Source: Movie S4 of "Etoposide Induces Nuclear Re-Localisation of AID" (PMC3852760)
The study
The authors use cultured NIH/3T3 mouse fibroblasts to study where the DNA-mutating enzyme AID (activation-induced cytidine deaminase) sits in the cell, and how DNA-damaging drugs affect this. Etoposide inhibits topoisomerase II and causes DNA double strand breaks. In untreated cells AID is found in the cytoplasm.

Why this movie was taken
It is one of several live recordings made to follow individual cells during and after etoposide. Cells were transiently transfected with GFP-AID (AID with GFP at its N-terminus), shown in a single greyscale panel; brightness reports GFP-AID. No separate nuclear marker is described for this movie. Etoposide (200 µM) is added at 00:00 and flushed out after 2 hours; cells then stay in standard medium. Live fluorescence microscopy, 40x oil objective, one image every 10 min; the printed clock reads h:min, from 00:00 to 15:40. No scale bar is given.

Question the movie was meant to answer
Where in each cell is GFP-AID during and after etoposide treatment, does its distribution change, and if so when and for how long?

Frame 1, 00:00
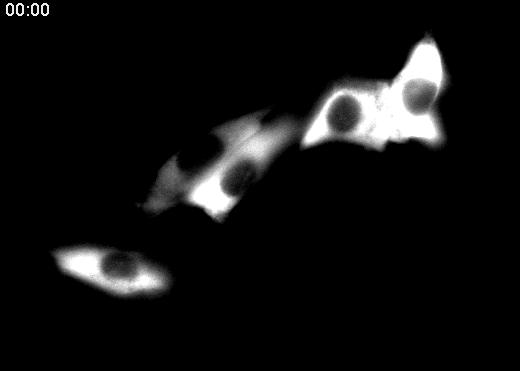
These fibroblasts hold GFP-AID almost entirely in the cytoplasm as etoposide is added, so the frame gives the baseline before DNA damage can have built up. All five expressing cells show a bright cell body around a dark oval, which is almost certainly the nucleus, though no marker confirms it. Brightness differs widely between cells, as expected when each takes up a different amount of plasmid, yet dim and bright cells exclude the protein alike. The nucleus of the brightest cell looks greyer; this may be a little nuclear GFP-AID, or just glow from cytoplasm above and below it.

From other work, this exclusion is a dynamic balance: AID is imported into the nucleus, exported by CRM1 through a signal at its C-terminus, and also retained in the cytoplasm. Export limits the enzyme's access to the genome, where it deaminates cytosine to uracil, and nuclear AID is also less stable. Fibroblasts do not normally rely on AID as B cells do, so they report general transport and damage responses.

Etoposide traps topoisomerase II on cut DNA, producing double strand breaks. The test is whether that shifts the balance, which would fill the dark nuclei relative to the cytoplasm, and whether any shift outlasts the washout at 2 hours.

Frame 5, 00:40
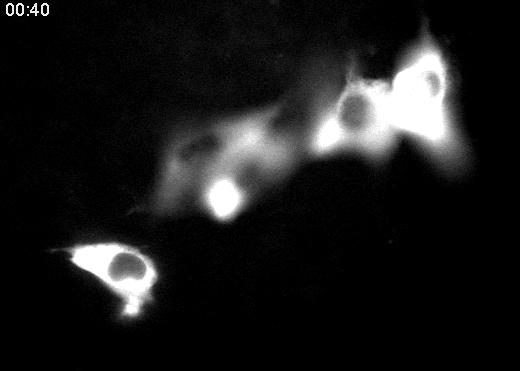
These fibroblasts still keep GFP-AID out of the nucleus after 40 minutes in etoposide, so export and cytoplasmic retention probably still outweigh import. In other cells, etoposide traps topoisomerase II and triggers damage signalling within minutes. Breaks have therefore probably formed here too, which suggests that damage alone does not release AID at once. The nuclei look somewhat greyer, but cytoplasm and background brightened as well and focus drifted, so this is not evidence of nuclear entry.

The cells' shapes change more than their AID distribution. The isolated cell draws in one end by 00:20, then pushes out a ruffled or blebbing protrusion at 00:30, while bright cytoplasm indents its nuclear outline. In the brightest cell, cytoplasm seems to spread over the nucleus, leaving a small dark patch, and a cell in the middle pair gathers its bright cytoplasm into a compact mound beside the nucleus. Contraction and thickening would explain both; without an untreated control, drug stress and ordinary motility cannot be separated.

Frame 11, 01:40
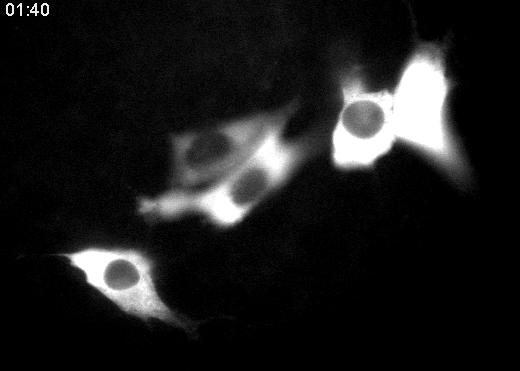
Four of the five fibroblasts still exclude GFP-AID from the nucleus near the end of etoposide exposure, so export and retention apparently still hold against import. Once focus sharpens at 01:00, their nuclei are dark ovals with crisp edges. The cell touching the brightest one has a slightly greyer nucleus by 01:20, but its cytoplasm is saturated and haze could account for this.

The brightest cell is the exception: its nucleus is pale at 01:00 and cannot be told from cytoplasm by 01:30. GFP-AID may be entering, but saturation, or thick cytoplasm above the nucleus as the cell contracts, would look the same. The full oval seen at 01:00 shows that my earlier "small dark patch" was partly a focus effect.

The cells remain motile. The isolated cell withdraws its ruffled protrusion, its nucleus rounds up as the indentation disappears, and it extends a thin tail. The brighter cell of the middle pair pushes out a process and spreads its mound of cytoplasm, so actin remodelling continues despite probable DNA damage.

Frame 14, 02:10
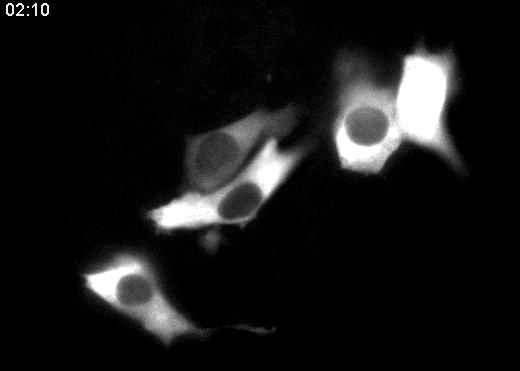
Washout has just begun, and four of the five fibroblasts still hold GFP-AID mainly in the cytoplasm, so two hours of etoposide has not collapsed the import–export balance in them. The brighter cell of the middle pair shows this best, with a dark, sharp-edged nucleus at 02:10. Its dim partner has a slightly greyer nucleus than at 02:00, and the cell touching the brightest one has lost contrast mainly because its cytoplasm dimmed, probably by thinning or a focal shift. Neither is convincing nuclear entry. The brightest cell remains saturated and unreadable.

Removing the drug should let trapped topoisomerase II complexes reverse in part, but breaks already processed would need repair, so damage signalling probably continues.

The cells keep remodelling. In the brighter middle cell, the thick cytoplasm beside the nucleus thins while the process becomes the bright end, and a small bleb-like protrusion appears below it. The isolated cell reveals a long, thin process at its lower end. The focus change around medium exchange may exaggerate these shifts.

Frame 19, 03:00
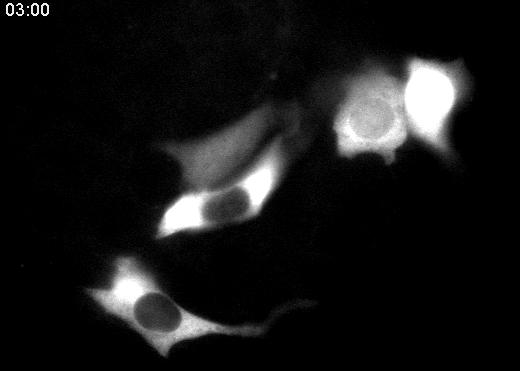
GFP-AID is now entering the nucleus in two of the five fibroblasts, the first convincing shift, and it comes after washout. In the dim cell of the middle pair, the nucleus pales steadily and is indistinguishable from cytoplasm by 02:50. In the cell touching the brightest one, the nucleus brightens while the cytoplasm dims, nearly matching by 03:00 with its outline still visible. The slight greying I discounted at 02:10 was probably the onset.

Nuclear signal roughly doubles in both cells between 02:10 and 03:00. The isolated cell and the brighter middle cell keep dark, sharp-edged nuclei over the same interval, so focus or a general brightness change cannot explain this. Filling over about 40 to 50 minutes suggests that export or cytoplasmic retention has weakened while import continues, perhaps through delayed damage signalling. A leakier nuclear envelope could also level the two compartments. Cell-to-cell differences in damage or response may explain the timing.

The isolated cell lengthens its tail and its nucleus broadens, probably by flattening. The brightest cell contracts and remains unreadable.

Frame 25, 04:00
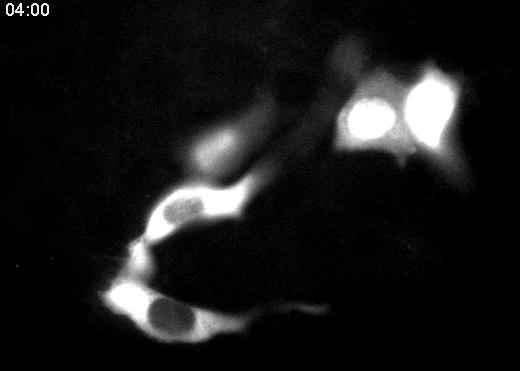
GFP-AID now concentrates in two nuclei instead of merely equalising, about two hours after washout. In the cell touching the brightest one, nucleus and cytoplasm match at 03:20; the nucleus then overtakes from about 03:40 and saturates by 04:00 as the cytoplasm dims. The nucleus of its dim counterpart in the middle pair stands out from 03:20. Nuclear thickness may exaggerate the contrast, but falling cytoplasmic signal supports real transfer. This weakens my leaky-envelope idea, since leakage alone would stop at equality; continued import with reduced export, or nuclear binding, probably traps the protein.

The brighter middle cell may be next: its nucleus greys from 03:20 while shrinking and showing a streak, perhaps an envelope fold, so overlying cytoplasm could contribute. It also extends a process that reaches the isolated cell by about 03:50 and swells by 04:00. The isolated cell still excludes GFP-AID. The brightest cell's saturated oval core, inside a dimmer margin, might be its nucleus but cannot be assigned.

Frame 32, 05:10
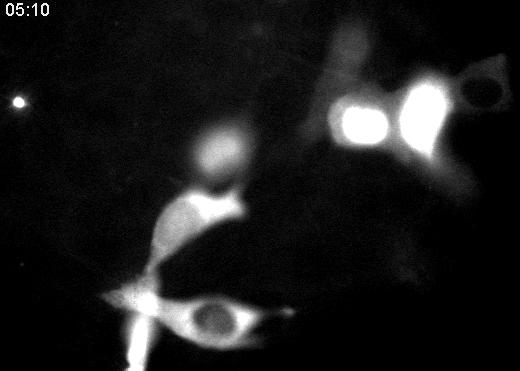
GFP-AID reaches a third nucleus more than two hours after washout, so the shift is spreading without the drug. In the brighter middle cell, nuclear signal has roughly tripled since 03:10, and by 05:10 the enlarged nucleus nearly matches the adjacent thin cytoplasm, which supports genuine entry over the overlying-cytoplasm alternative. The two earlier responders keep GFP-AID concentrated in the nucleus, while the cell touching the brightest one contracts its cytoplasm.

The isolated cell behaves differently: its nucleus fills within ten minutes, matches the cytoplasm at 04:40, and is clearly dark again by 05:00, though still about twice its earlier level. Cytoplasm on both sides of the nucleus dims at 04:40, as expected if protein moved in. In fibroblasts and B cells without etoposide, AID enters nuclei in pulses of about 30 minutes (PMC6411215), so this may be such a pulse. A nuclear envelope rupture that resealed also fits, because the signal equalises without overshooting and a neighbour's thick process has just pushed across this cell. A newly visible dim cell beside the brightest one also excludes GFP-AID.

That process belongs to the brighter middle cell: its swollen end crosses the isolated cell by 04:30 and emerges on the far side, still joined to the cell body by a thin neck.

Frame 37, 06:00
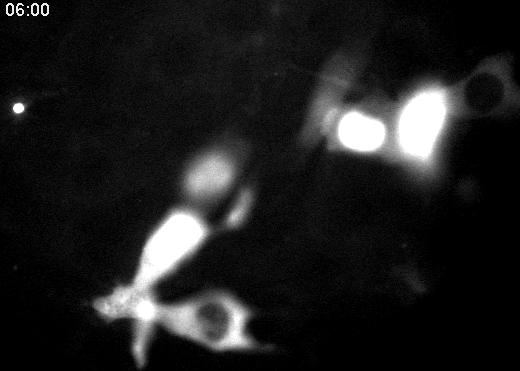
The brighter middle cell is gathering GFP-AID into its cell body, probably including the nucleus. At 05:20 the nucleus is paler but still distinguishable; by 05:30 a saturated oval with a dimmer margin lies over it, and from 05:50 the whole body saturates. Meanwhile the cytoplasm beside the nucleus narrows to a thin neck ending in a small foot, as if contraction were drawing its contents inward. Nuclear accumulation and cytoplasmic thickening therefore cannot be separated at the end.

The part of its leading process beyond the isolated cell shortens and dims as the neck to the cell body brightens, so the middle cell is probably withdrawing that process and its cytoplasm.

The two early responders stay nuclear, one now for over two hours, so their altered balance is sustained. The isolated cell withdraws a thin process, and its nuclear signal keeps falling, close to its level before the brief entry by 06:00. Export therefore seems to have cleared the protein over about an hour, fastest at first. The dim neighbour of the brightest cell also still excludes GFP-AID.

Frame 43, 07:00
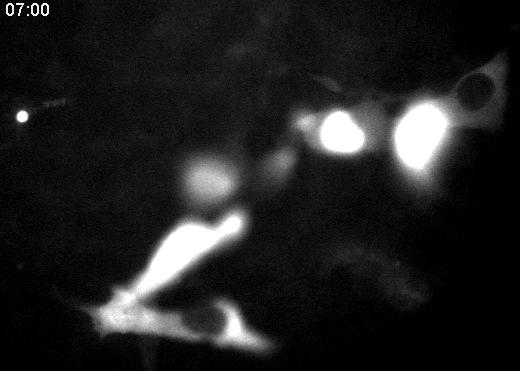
GFP-AID stays concentrated in the nucleus of the early responder touching the brightest cell, five hours after washout, so its altered balance persists without drug. Its cytoplasm on the free side collapses from a broad sheet into a narrow process by 06:20; a blurred lump at the end of that process then pinches away by 07:00, apparently shedding cytoplasm or retracting from it. The nuclear signal becomes notched at intervals from about 06:10, probably because the nucleus deforms as the cell moves. The dim middle responder loses its visible cytoplasmic tail by about 06:40 and becomes a blurred glow while its neighbours are sharp. It probably sits higher as it rounds, so nuclear retention there is likely but no longer readable.

The brighter middle cell reverses its earlier narrowing: its foot fills from 06:20 and the neck widens until they merge with the body by 07:00. Cytoplasm is evidently flowing back, though saturation still hides the nucleus.

The isolated cell elongates and narrows around its nucleus, which is sharply dark again by 06:50 after a blurred, slightly greyer phase, more consistent with focus or overlying cytoplasm than with entry. It and the brightest cell's dim neighbour still exclude GFP-AID, so the response remains cell-specific.

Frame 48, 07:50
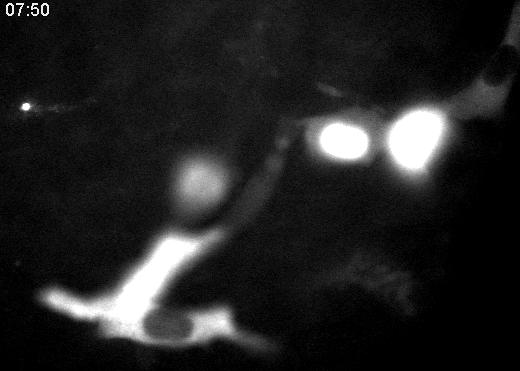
Nuclear GFP-AID persists in the responder touching the brightest cell almost six hours after washout, while the isolated cell and the brightest cell's dim neighbour still keep it out. In this responder, the notch disappears by about 07:20 and the nucleus becomes a smooth oval without losing its signal. The earlier deformation was therefore reversible and did not release AID. The dim middle responder is now a round, out-of-focus glow, so its nucleus and cytoplasm cannot be compared.

The brighter middle cell repolarises. A bright bulge appears at its end over the isolated cell by 07:20, swells by 07:30, then spreads into a long process by 07:50 as the opposite end tapers. Cytoplasm probably flows toward a new leading end while the rear contracts. Saturation still hides its nucleus.

The isolated cell's nucleus rounds up and looks slightly greyer, but its cytoplasm also brightens and the saturated neighbour now adjoins it, so I do not read this as entry. The lump that left the responder's process drifts toward the middle cell and by 07:50 is drawn out into a thin strand linking the two, so it may have been captured by either cell; its owner is unclear. The dim neighbour elongates away.

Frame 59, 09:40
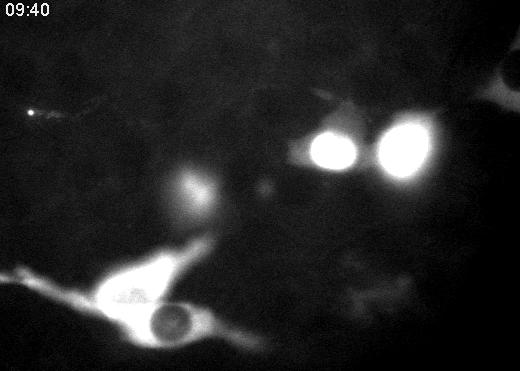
Almost eight hours after washout, the responder touching the brightest cell still holds GFP-AID in a saturated nucleus, with only a thin, dim cytoplasm around it, so retention far outlasts the drug. The dim middle responder becomes an uneven glow from 08:10, probably a rounded cell above focus, and its compartments still cannot be separated.

The isolated cell's nucleus rounds up and stays dark and sharp-edged, so its exclusion is stable. A faint central brightening at 09:40 might be nucleolar, but one frame cannot establish that. The brightest cell's dim neighbour also still excludes GFP-AID as it withdraws.

The brighter middle cell keeps repolarising: it lengthens a process away from the responders while its body thickens. The thin strand between it and the responder breaks by 08:30 and leaves a small, detached-looking remnant. Because that material first separated from the responder and only later joined the middle cell, it may be a shed fragment of cytoplasm rather than either cell's trailing end. At 09:40 a greyer patch appears in the saturated body, perhaps a nucleus slightly dimmer than cytoplasm; that would hint at incomplete or reversing accumulation.

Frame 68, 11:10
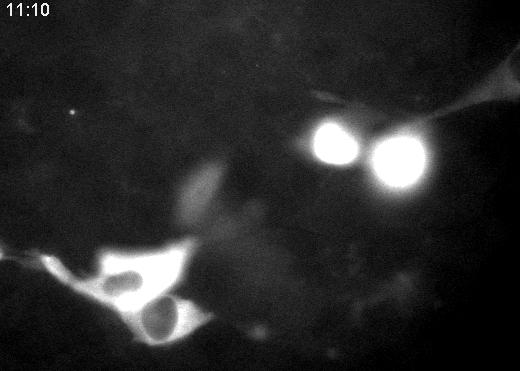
The brighter middle cell now clearly excludes GFP-AID from its nucleus, about nine hours after washout. The grey patch suspected at 09:40 becomes a distinct oval by 10:00 and sharpens and darkens through 11:10, while the surrounding cytoplasm stays saturated. Since this nucleus nearly matched nearby cytoplasm at 05:10, export or cytoplasmic retention has probably recovered. Saturation hid when that began, and thinning of overlying cytoplasm may contribute to the clearer contrast. The cell also broadens, raising a new corner by 11:00.

Recovery is not universal. The responder touching the brightest cell keeps a saturated nucleus as its cytoplasm fades further. The dim middle responder changes from a round glow to a dimmer, elongated oval from 10:40, with faint haze beside it by 11:00; it may be respreading with GFP-AID still nuclear, but focus is poor.

The isolated cell withdraws its process and still excludes GFP-AID; its central brightening did not become a stable structure, so a nucleolar signal is unsupported. The brightest cell rounds into a smooth, unreadable ball, while its dim neighbour extends a process back toward it.

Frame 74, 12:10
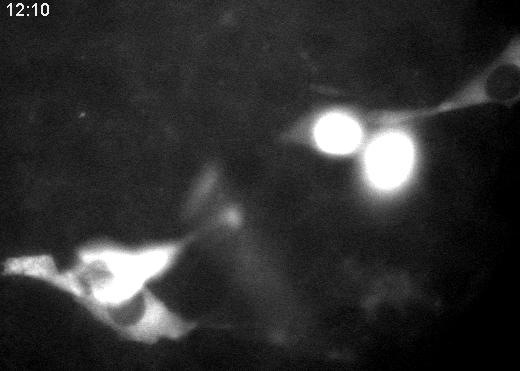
The brighter middle cell keeps GFP-AID out of its nucleus ten hours after washout, so its recovered exclusion now looks sustained. The dark oval blurs at 11:20–11:30, is sharp again by 11:40 and rounds at 11:50; its later mottling probably reflects folding or overlying cytoplasm as the cell moves rather than re-entry. The long process away from the responders spreads into a broad, ruffled end by 12:00, probably through actin-driven protrusion, while the nucleus shifts toward that side. A second, thin process extends the other way and ends in a bright knob.

The responder touching the brightest cell stays saturated in its nucleus, which rounds up by 12:10, so retention there continues. The dim middle responder narrows and fades instead of respreading as I suggested; loss of GFP-AID or focal drift could explain this.

The isolated cell's nucleus remains dark, though its neighbour partly covers it. As the brightest cell's dim neighbour moves back, its nucleus comes into view and is distinctly dark, confirming exclusion.

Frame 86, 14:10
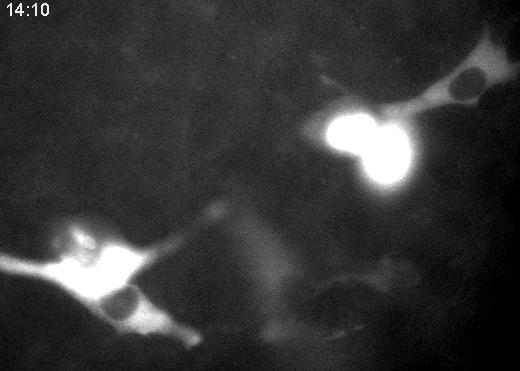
Twelve hours after washout, two fibroblasts clearly exclude GFP-AID, while recovery in the brighter middle cell has become uncertain. Its nucleus is a distinct grey oval until about 12:50, then pales through 13:50. By 14:10 it cannot be identified within a dim, bulging margin holding bright patches. GFP-AID may be re-entering, but the saturated cytoplasm beside it suggests contraction is piling cytoplasm over the nucleus, or pushing the nucleus out of focus. I therefore soften my earlier "sustained" exclusion. The cell's broad leading end becomes a long, smooth process, so it is still polarised.

The isolated cell's nucleus, partly covered by this neighbour at first, is fully exposed and dark at 14:10 as the cell extends a new process. The brightest cell's dim neighbour also keeps a dark nucleus while it broadens.

The responder touching the brightest cell stays saturated, consistent with continued nuclear retention. From 13:30 the two saturated bodies merge in outline, probably by contact or overlap rather than fusion. The dim middle responder fades from view by about 13:10; GFP-AID loss, death or departure from focus are all possible.

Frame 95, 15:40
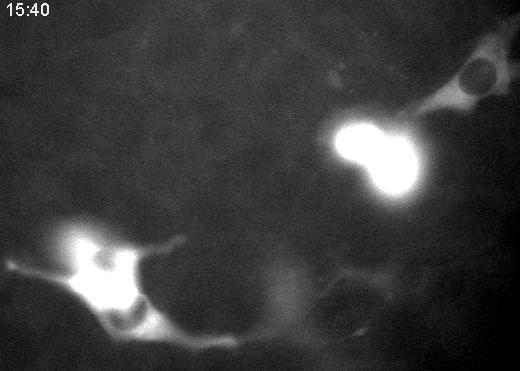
By the end, nearly fourteen hours after washout, exclusion and probable nuclear retention of GFP-AID still coexist in this field, so the response differs in duration between cells. The brightest cell's dim neighbour keeps a dark, round nucleus while withdrawing its rear process. The isolated cell's nucleus stays dark wherever exposed, although its saturated neighbour slides over it, and the cell extends a long, thin process.

In the brighter middle cell, a small grey oval reappears by 14:40, then narrows into a notch as saturated cytoplasm closes around it. If this is the nucleus, overlying cytoplasm explains the earlier paling better than re-entry; a gap between lobes remains possible. Its long process thins and retracts as the body thickens, so it is losing its polarity.

The responder touching the brightest cell remains saturated and its cytoplasmic margin fades further. Continued nuclear retention fits, but rounding up could now look the same. The dim middle responder's fate stays unresolved, since neither the nearby haze nor a faint cell with a dark centre can be assigned to it.

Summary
GFP-AID's location reflects nuclear import balanced, from other work, by CRM1 export, cytoplasmic retention and nuclear degradation (PMC4914351, PMC4565580). At 00:00 all five fibroblasts exclude it from the nucleus, and at least four still do at the 2-hour washout; the brightest cell soon becomes unreadable. Entry becomes convincing only afterwards. In the dim middle cell and the cell touching the brightest one, nuclear signal doubles by 03:00, nucleus and cytoplasm equalise around 02:50–03:20, and the nucleus is brighter by 04:00. Overshoot beyond equality argues against simple leakage and suggests continued import with weakened export, nuclear binding or slower nuclear degradation. The brighter middle cell nearly equalises by 05:10, is hidden by saturation, then shows exclusion from about 10:00 to 12:10. Its later paling is probably overlying cytoplasm. The isolated cell fills briefly at 04:40–04:50 but is otherwise excluding, as is a dim neighbour faintly visible from 04:20. Delayed damage signalling probably drives the lasting shift, but neither damage nor transport was measured. Throughout, the cells contract, extend processes and repolarise.

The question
Partly answered. GFP-AID is cytoplasmic before and during etoposide (00:00) in the readable cells. It moves into the nucleus in some cells after washout: 03:00 shows near-equalisation, and the 03:20–04:00 frames show accumulation. A companion recording with a nuclear marker (Movie S5) shows GFP-AID overtaking the cytoplasm inside the marked nucleus over a similar period, which supports reading the bright ovals as nuclei. Duration varies. The brighter middle cell approaches equality by 05:10 and excludes GFP-AID again by 10:00–11:10. The responder touching the brightest cell appears nuclear for at least six hours (06:00, 09:40), possibly to 15:40, though rounding weakens the late reading. The dim middle responder is readable only until about 06:30. The isolated cell and dim neighbour exclude GFP-AID late (11:10, 15:40). Saturation, focus drift, a rising background, few cells, and no nuclear marker or untreated control in this movie prevent a firm frequency, duration or cause.

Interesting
Nuclear entry is delayed and differs between neighbours given the same drug. Cell-cycle stage could matter, because topoisomerase II poisons damage DNA most in S/G2 (PMC12818603) and nuclear AID stability varies with the cycle (PMC4565580). Cell type may matter too: etoposide did not shift AID in lymphoma cells (PMC4914351). The difference is fairly certain; its cause is a guess. A cell-cycle reporter with a live break marker such as 53BP1, plus untreated controls, would test it.

The isolated cell fills within ten minutes, equalises at 04:40 and is dark again by 05:00. Brief entry is fairly certain, since its cytoplasm dims as the nucleus fills; its cause is not. It could be one of the roughly 30-minute AID pulses reported in cells without etoposide (PMC6411215), or a nuclear envelope rupture and repair as a neighbour's thick process pushed across. Co-imaging an NLS-tagged red protein, which would spill out on rupture but not in a pulse, with faster confocal stacks would separate them.

The responder touching the brightest cell loses its spread cytoplasm while staying saturated, whereas clear excluders remain spread and motile. Lasting nuclear AID might accompany heavier damage or early death, or rounding might exaggerate the nuclear signal. Confidence is low, with so few cells. A caspase reporter and nuclear marker, comparing wild-type with catalytically inactive AID, would show whether AID activity contributes.

